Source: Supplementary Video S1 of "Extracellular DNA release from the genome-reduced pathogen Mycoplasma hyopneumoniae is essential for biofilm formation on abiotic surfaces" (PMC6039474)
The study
The authors grow M. hyopneumoniae, a wall-less bacterial pathogen of pigs, on glass and on porcine epithelial cell monolayers, and examine infected pig airways. They study how the bacteria settle on surfaces, what lies between the cells, and how cells differ in size and form. Typical cells are reported as 0.4-1.2 µm across, about 0.5 µm on average.

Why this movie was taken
It is part of the live imaging of unusually large cells, which the authors call large cell variants, adhering to an abiotic surface. The bacteria are the lab-adapted strain J in a glass-bottom dish; no drug or nuclease treatment is stated for this movie. It is a single greyscale phase-contrast panel (live imaging used a 100x oil objective), with no fluorescent colour visible; the rainbow bar at lower right belongs to the time display. Images every 5 min for about 11 h (printed clock 0:00:00 to 11:10:01), played at 7 frames/s. Scale bar 2 µm. The frames carry no label saying which object is the cell of interest.

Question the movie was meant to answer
How do the shape, size and phase-contrast appearance of a large cell and its surroundings behave over several hours, if they change at all?

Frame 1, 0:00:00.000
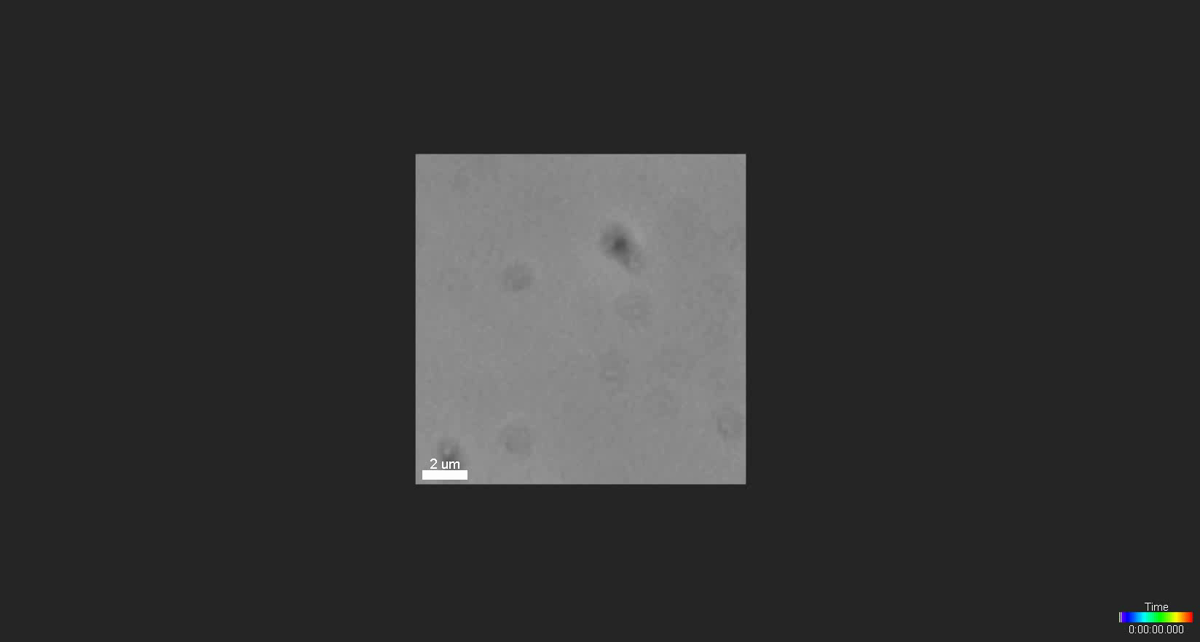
Mycoplasma hyopneumoniae lives without a cell wall, so only a cholesterol-containing membrane, membrane proteins and some internal scaffolding separate its cytoplasm from the medium. With no peptidoglycan to fix its shape or resist turgor, a cell can round up, stretch or swell as membrane supply, osmotic balance and adhesion shift. In pigs, surface adhesins hold it to airway cilia; here strain J has only glass and adsorbed medium components to grip. Its small genome leaves it dependent on imported nucleotides, amino acids and lipids, and it grows slowly, so eleven hours is probably only a generation or two at best. The experiment asks whether an unusually large cell stays stable, grows, divides or breaks down.

At the start the population is sparse and separate. The most conspicuous body is compact and optically dense, about 1.5 by 2 µm, with a darker core and a tapering, paler end, well above the usual 0.5 µm. It could be one large cell, or a small cluster or cell pair that phase contrast cannot resolve. Around it lie fainter discs of roughly 1.3 µm, perhaps thin, flattened or low-density cells, although defocus would also make small cells look broad and pale. Any of these could be the large variant; one frame cannot show adhesion or viability.

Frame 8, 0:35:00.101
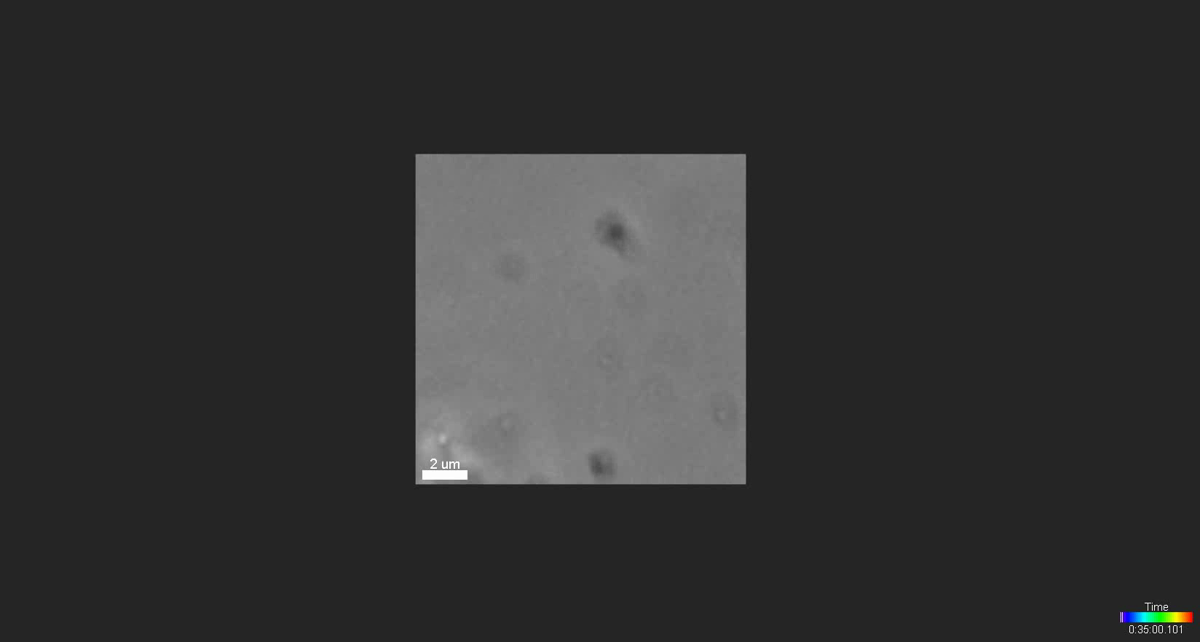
The attached cells hold their place and form, while a clumped mass moves through the medium around them. The large dense body keeps its dark core and tapered end, with no visible growth, division or lysis. It and the faint discs keep their spacing apart from a small shared drift, so they are probably adherent to the glass, a point the first frame could not settle.

The mass, many micrometres across, enters by 10 min, covers the dense body at 20 min and has largely left by 35 min. It lies somewhere different every 5 min, as expected of a loose, floating aggregate, probably cells bound with extracellular material or medium precipitate. Its passing does not dislodge the dense body.

Between 10 and 20 min a second dense body, just over 1 µm, appears near the lower edge and stays put. That is too sudden for growth; it probably settled from suspension or was shed by the aggregate. The discs look fainter, but a slight focus shift could explain that.

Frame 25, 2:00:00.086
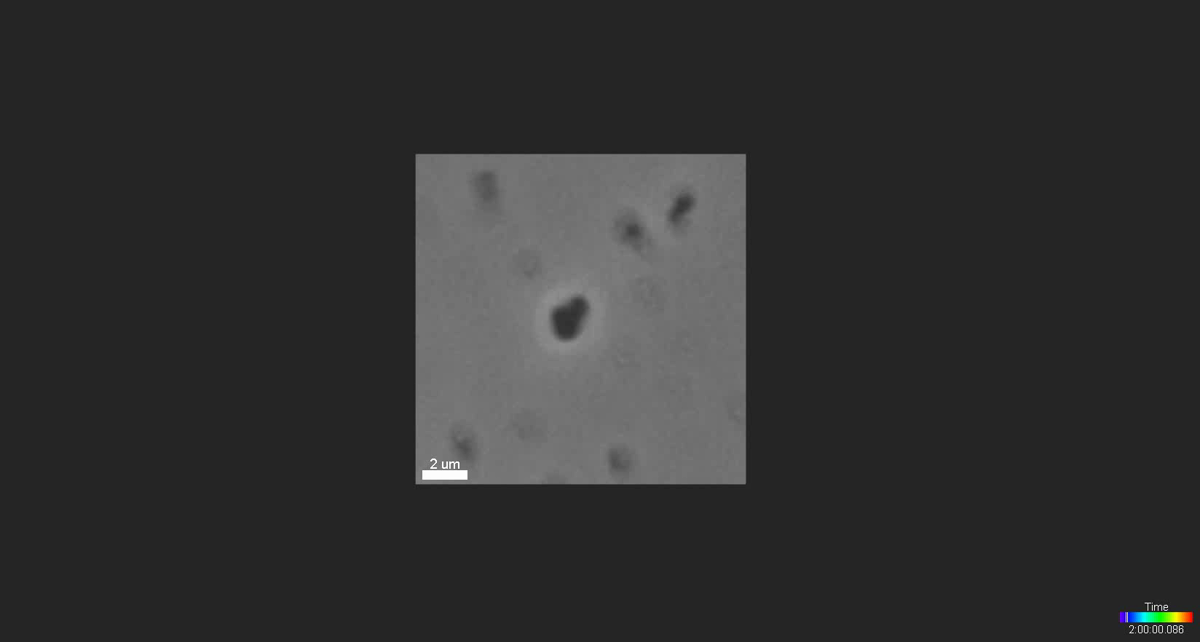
A new, much larger body lands among the attached cells and is probably the large variant, so my earlier focus on the tapered dense body was likely misplaced. It is absent at 35 min but present at 40 min as a smooth disc about 1.7 to 1.8 µm wide, far too fast for growth, so it most likely settled from suspension. It then stays within about half a micrometre of the same spot relative to its neighbours, even as loose aggregates pass at 0:55 and 1:05, which suggests it is attached.

Its outline does not stay fixed. It is round until 1:05, bulges on one side by 1:10, carries a notch from 1:15 to 1:30, and is then a smooth disc again, slightly wider at about 1.85 µm, at 1:35 and 1:40. From 1:45 it is oval, and by 2:00 two-lobed. A slack, wall-less membrane could fold inward and spring back within five minutes like this. A lobed body rocking so that its notch faces up or down is the main alternative, though a tight cluster of round cells would rarely present so smooth a disc. Lobes that come and go are not division. Its uniform phase-darkness argues against lysis.

Smaller bodies also arrive, including a paired one by 1:45, so settling from the medium continues.

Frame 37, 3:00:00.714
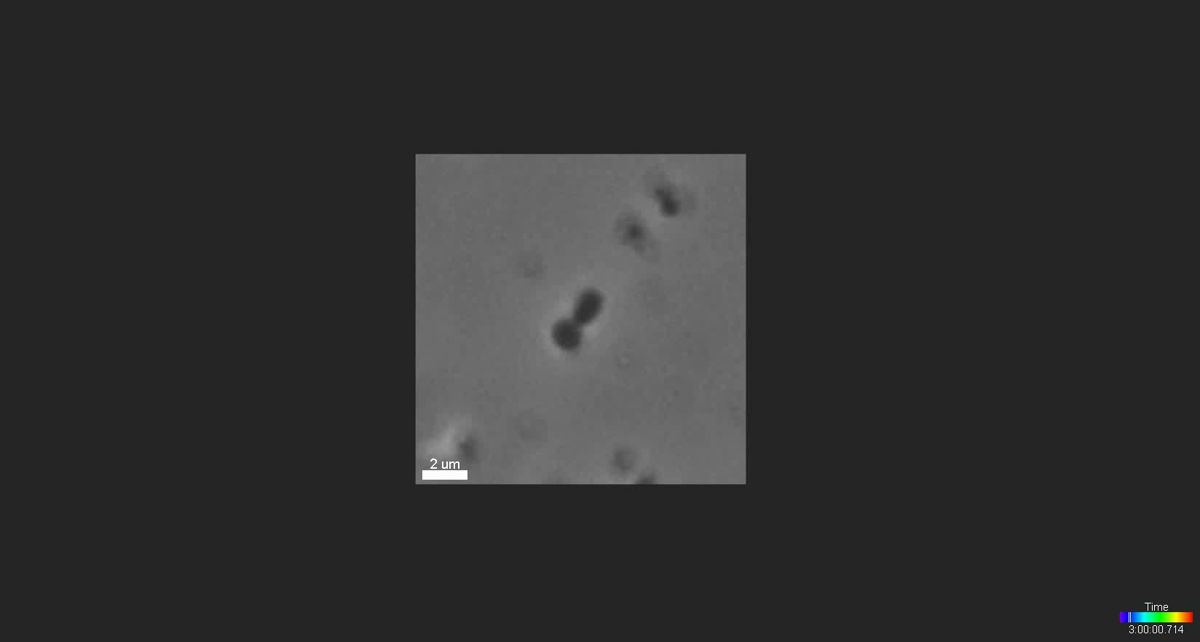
The large body is resolving into two joined lobes, with a waist that deepens through the hour. It is a plump, notched mass at 2:00 and 2:10, has a smaller lobe on a larger one at 2:20, and is two nearly equal, touching rounded lobes from 2:25. By 2:50 to 3:00 only a narrow junction links two lobes about 1.3 µm wide, and overall length has grown from roughly 2.1 to 3 µm. My earlier reading of transient lobes needs revising: this waist persists, so division of one large cell by constriction is now plausible.

It is not proven. The long axis swings between images, as expected of a body pivoting on a loose attachment, so tipping could add to the apparent lengthening. However, a ready-made pair of 1.3 µm cells seen end-on would show a disc of about 1.3 µm, not the smooth 1.85 µm disc of 1:35 to 1:40, which favours a single cell changing shape over an adhering pair lying down. A more compact cluster is not excluded. The smaller paired body nearby swings similarly without separating. The lobes remain phase-dark, with no sign of lysis, although the surrounding halo weakens, perhaps as the body thins or shifts in focus. One neighbouring body is gone by 2:10, so not everything is firmly attached.

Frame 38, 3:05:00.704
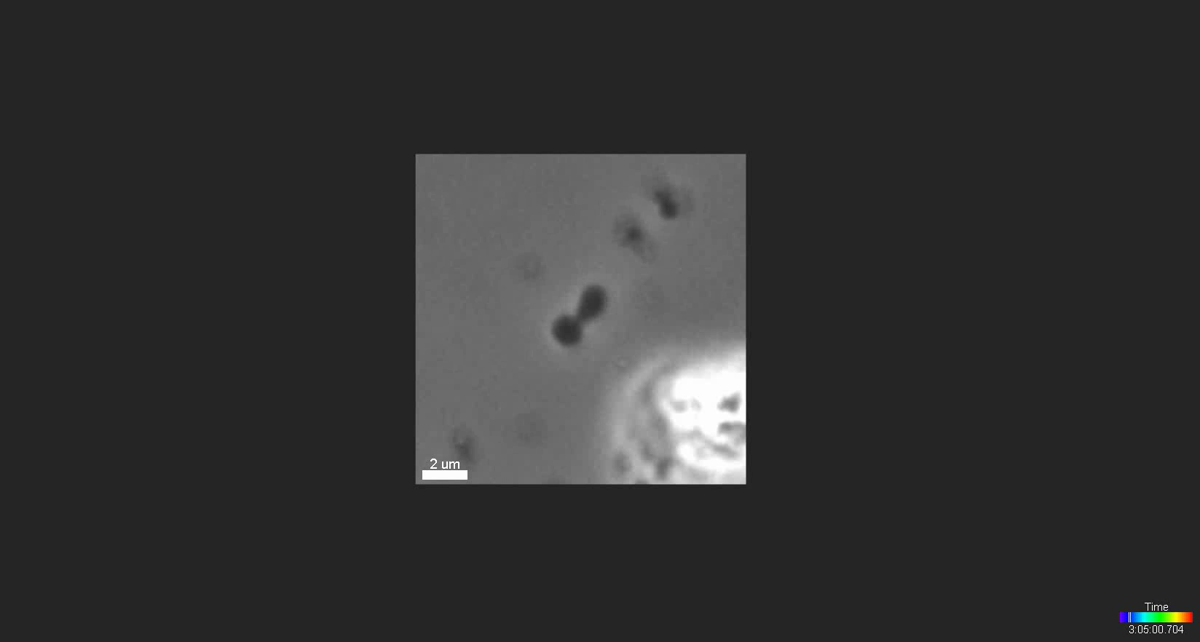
The large body stays a linked pair of lobes, and the link now looks more like a drawn-out neck. One lobe remains round, about 1.3 µm across, while its partner tapers toward the junction like a pear. A neck of this kind suits a wall-less cell whose membrane and cytoplasm are still continuous as two halves pull apart, but two touching cells blurred together by diffraction could look similar. The lobe centres are perhaps 0.1 µm further apart, no more than the pivoting seen earlier could produce, so this supports fission only weakly and shows no separation. Both lobes stay evenly phase-dark, with no sign of lysis.

Another floating aggregate, at least 5 µm across and bright probably because it is thick, has arrived within a few micrometres. The pair and the smaller paired body keep their places beside it, which strengthens the case that they are attached. Small bodies near the lower edge still show through the aggregate's margin, so it has not visibly swept them away.

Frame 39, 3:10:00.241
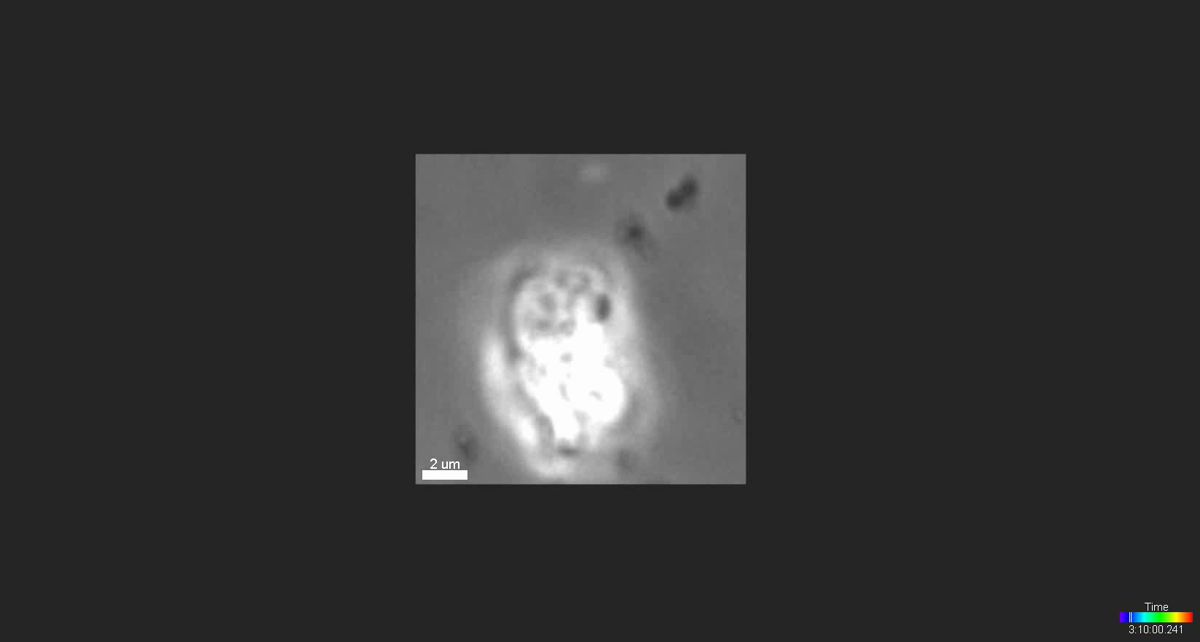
The floating aggregate has drifted over the linked pair, so whether the neck still holds cannot be judged now. The mass is about 7 by 10 µm and has shifted at least 6 µm in five minutes, consistent with a loose clump carried by the medium. One dark spot showing through it lies within about half a micrometre of the pear-shaped lobe's last position and may be that lobe, but it looks smaller and could belong to the clump. The partner lobe is lost in the glare, which is optical masking and not evidence of lysis or detachment.

Outside the mass, the smaller paired body has swung round and shifted about 0.7 µm with its lobes still joined, probably pivoting on a flexible attachment. The diffuse body beside it stays put. Of the small bodies seen through the aggregate's margin last time, one remains near its place but the darker one has gone, so it was probably part of the clump or was carried off.

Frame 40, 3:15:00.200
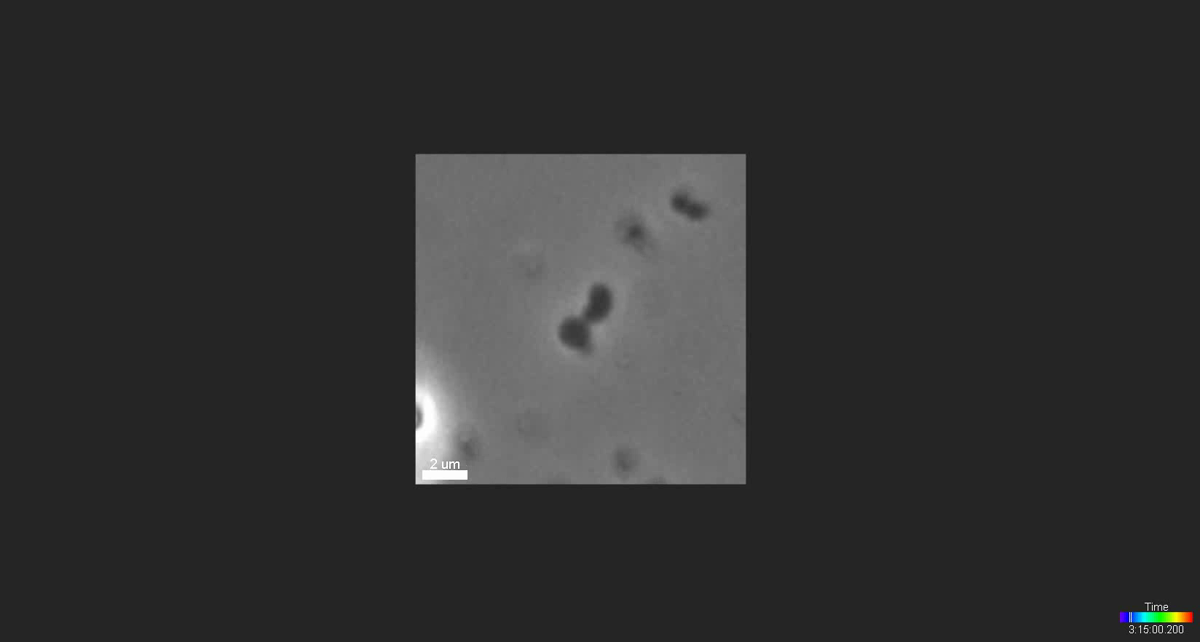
The linked pair has survived the aggregate's passage with both lobes and a narrow junction intact, so its hold on the surface and the link between the lobes both withstood whatever contact or flow the clump brought. The lobe farther from the glass-bound neighbours below lies within about 0.3 µm of the dark spot seen through the clump, so that spot was probably this lobe, partly masked by glare.

The pair is about 3.2 µm long, little changed from before, so fission has not visibly advanced to separation. One lobe is now elongated and curves toward the junction, while the rounder one bears a small projection on its far side. That could be a membrane bleb, a small adhering cell, or material left by the aggregate. Both lobes stay evenly phase-dark, without signs of lysis.

The smaller pair has swung roughly a quarter turn and shifted about 0.7 µm, still joined, again suggesting a flexible tether. Its diffuse neighbour and the faint bodies near the lower edge remain in place.

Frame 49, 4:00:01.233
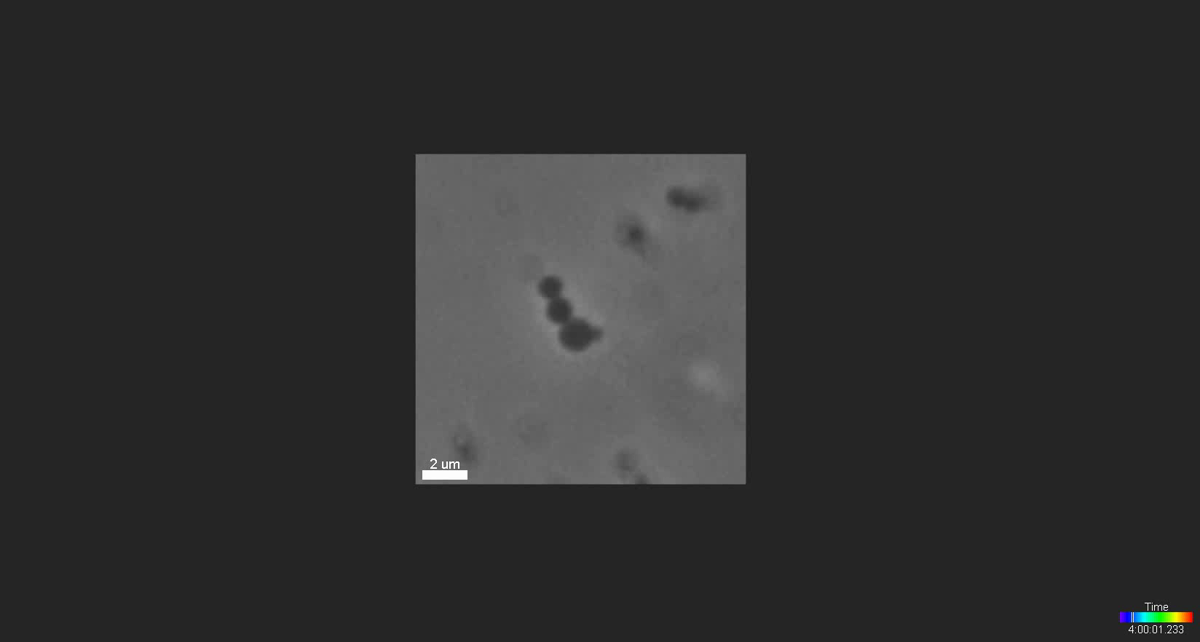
The large body has become a linked chain: the outer lobe develops its own waist, while the rounder lobe holds its place as the pivot. That outer lobe is bent and pinched by 3:30, and from 3:40 it stays as two knobs. By 4:00 three rounded units, roughly 1, 1.1 and 1.5 µm across, sit in a row about 3.7 µm long. Simple binary fission, as I suggested earlier, no longer fits well. Unequal beading of a wall-less cell, through repeated constriction or membrane tension rounding up an elongated lobe, is plausible, and could redistribute existing volume without much growth. A folded cluster of adhering cells opening out would look similar.

The outer units swing through a wide angle between 3:50 and 4:00 without parting, so the links hold but bend or rotate freely. The small knob on the largest unit fades and reappears, roughly turning with the chain, so it is probably attached. All units remain phase-dark, with no sign of lysis.

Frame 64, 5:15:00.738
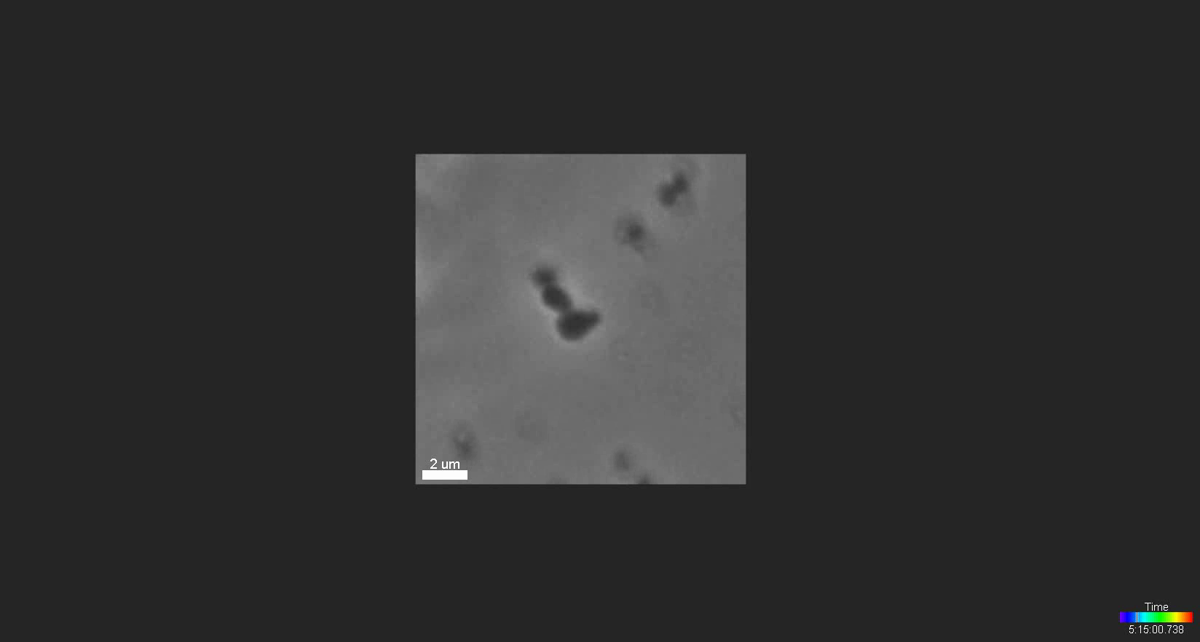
The chain neither separates nor measurably lengthens over these 75 minutes, remaining about 3.6 µm long with an unchanged dense area, but its units do not stay neat spheres. That weakens a simple picture of steady division and favours a flexible, attached assembly, either one beaded wall-less cell or several adhering cells.

The largest unit is angular at 4:10, nearly round at 4:40 and 4:50, pointed again at 5:00, and a wedge about 1.9 µm long by 5:15. Its small knob now merges into a broad taper. A bleb retracting and re-extending could do this, but so could a fixed projection rolling out of view as the chain pivots, which it does through about 70° before 5:05. The outer units become less regular from 4:40, and the end one is softer and paler at 5:15, probably because it tilts out of focus; early loss of density cannot be excluded.

Small dense bodies drift against or close beside the chain at 4:35, 4:45 and 4:55, and each is gone five minutes later, so chance contact from the medium does not readily add cells to it. The smaller pair turns between 4:25 and 4:30 and then holds its angle.

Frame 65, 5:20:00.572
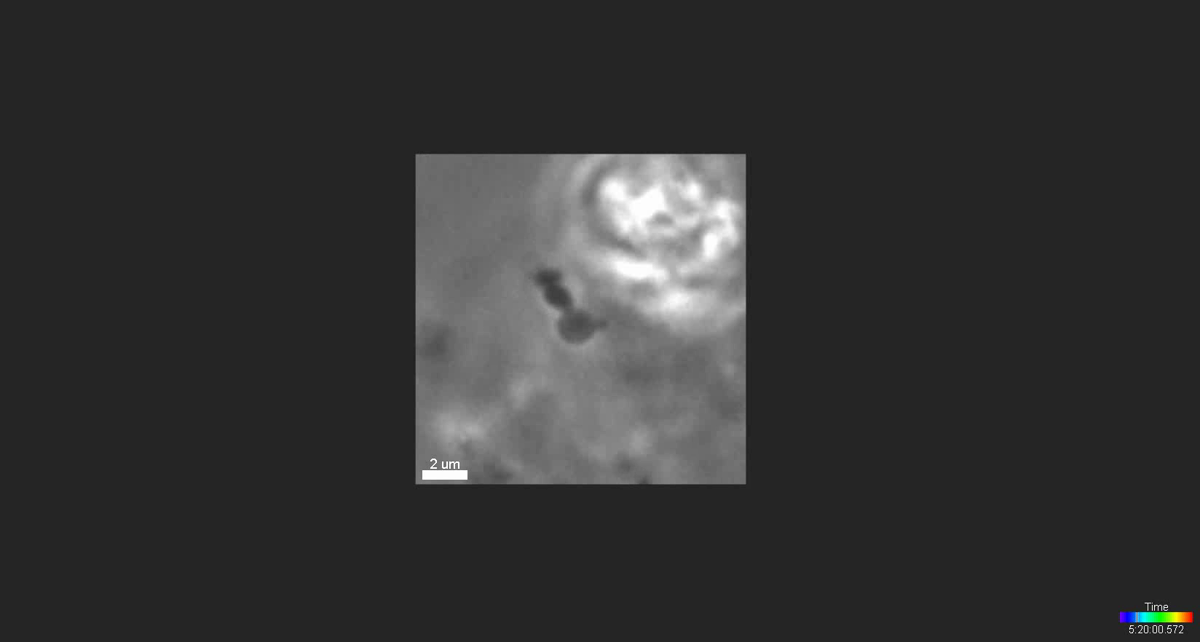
The largest unit of the chain has rounded up and looks paler within five minutes, just as a thick aggregate arrives and spreads stray light across the field. The wedge is now a smooth disc about 1.6 µm across with a thin projection on its far side, so the knob that had merged into the taper is distinct again. A thick wedge turning or relaxing into a disc would lose some phase density, and the aggregate's glare would remove more, so these are the simplest causes. A wall-less cell taking up water would also round up and dilute its cytoplasm, and a membrane leak would lower its density further. The middle unit pales only slightly, so glare alone may not explain everything, but one image under a moving aggregate cannot show swelling, leakage or whether the units share cytoplasm.

The end unit looks dense again and sits crosswise, so its earlier pallor was probably tilt. The chain holds its place and links; the aggregate hides the smaller pair.

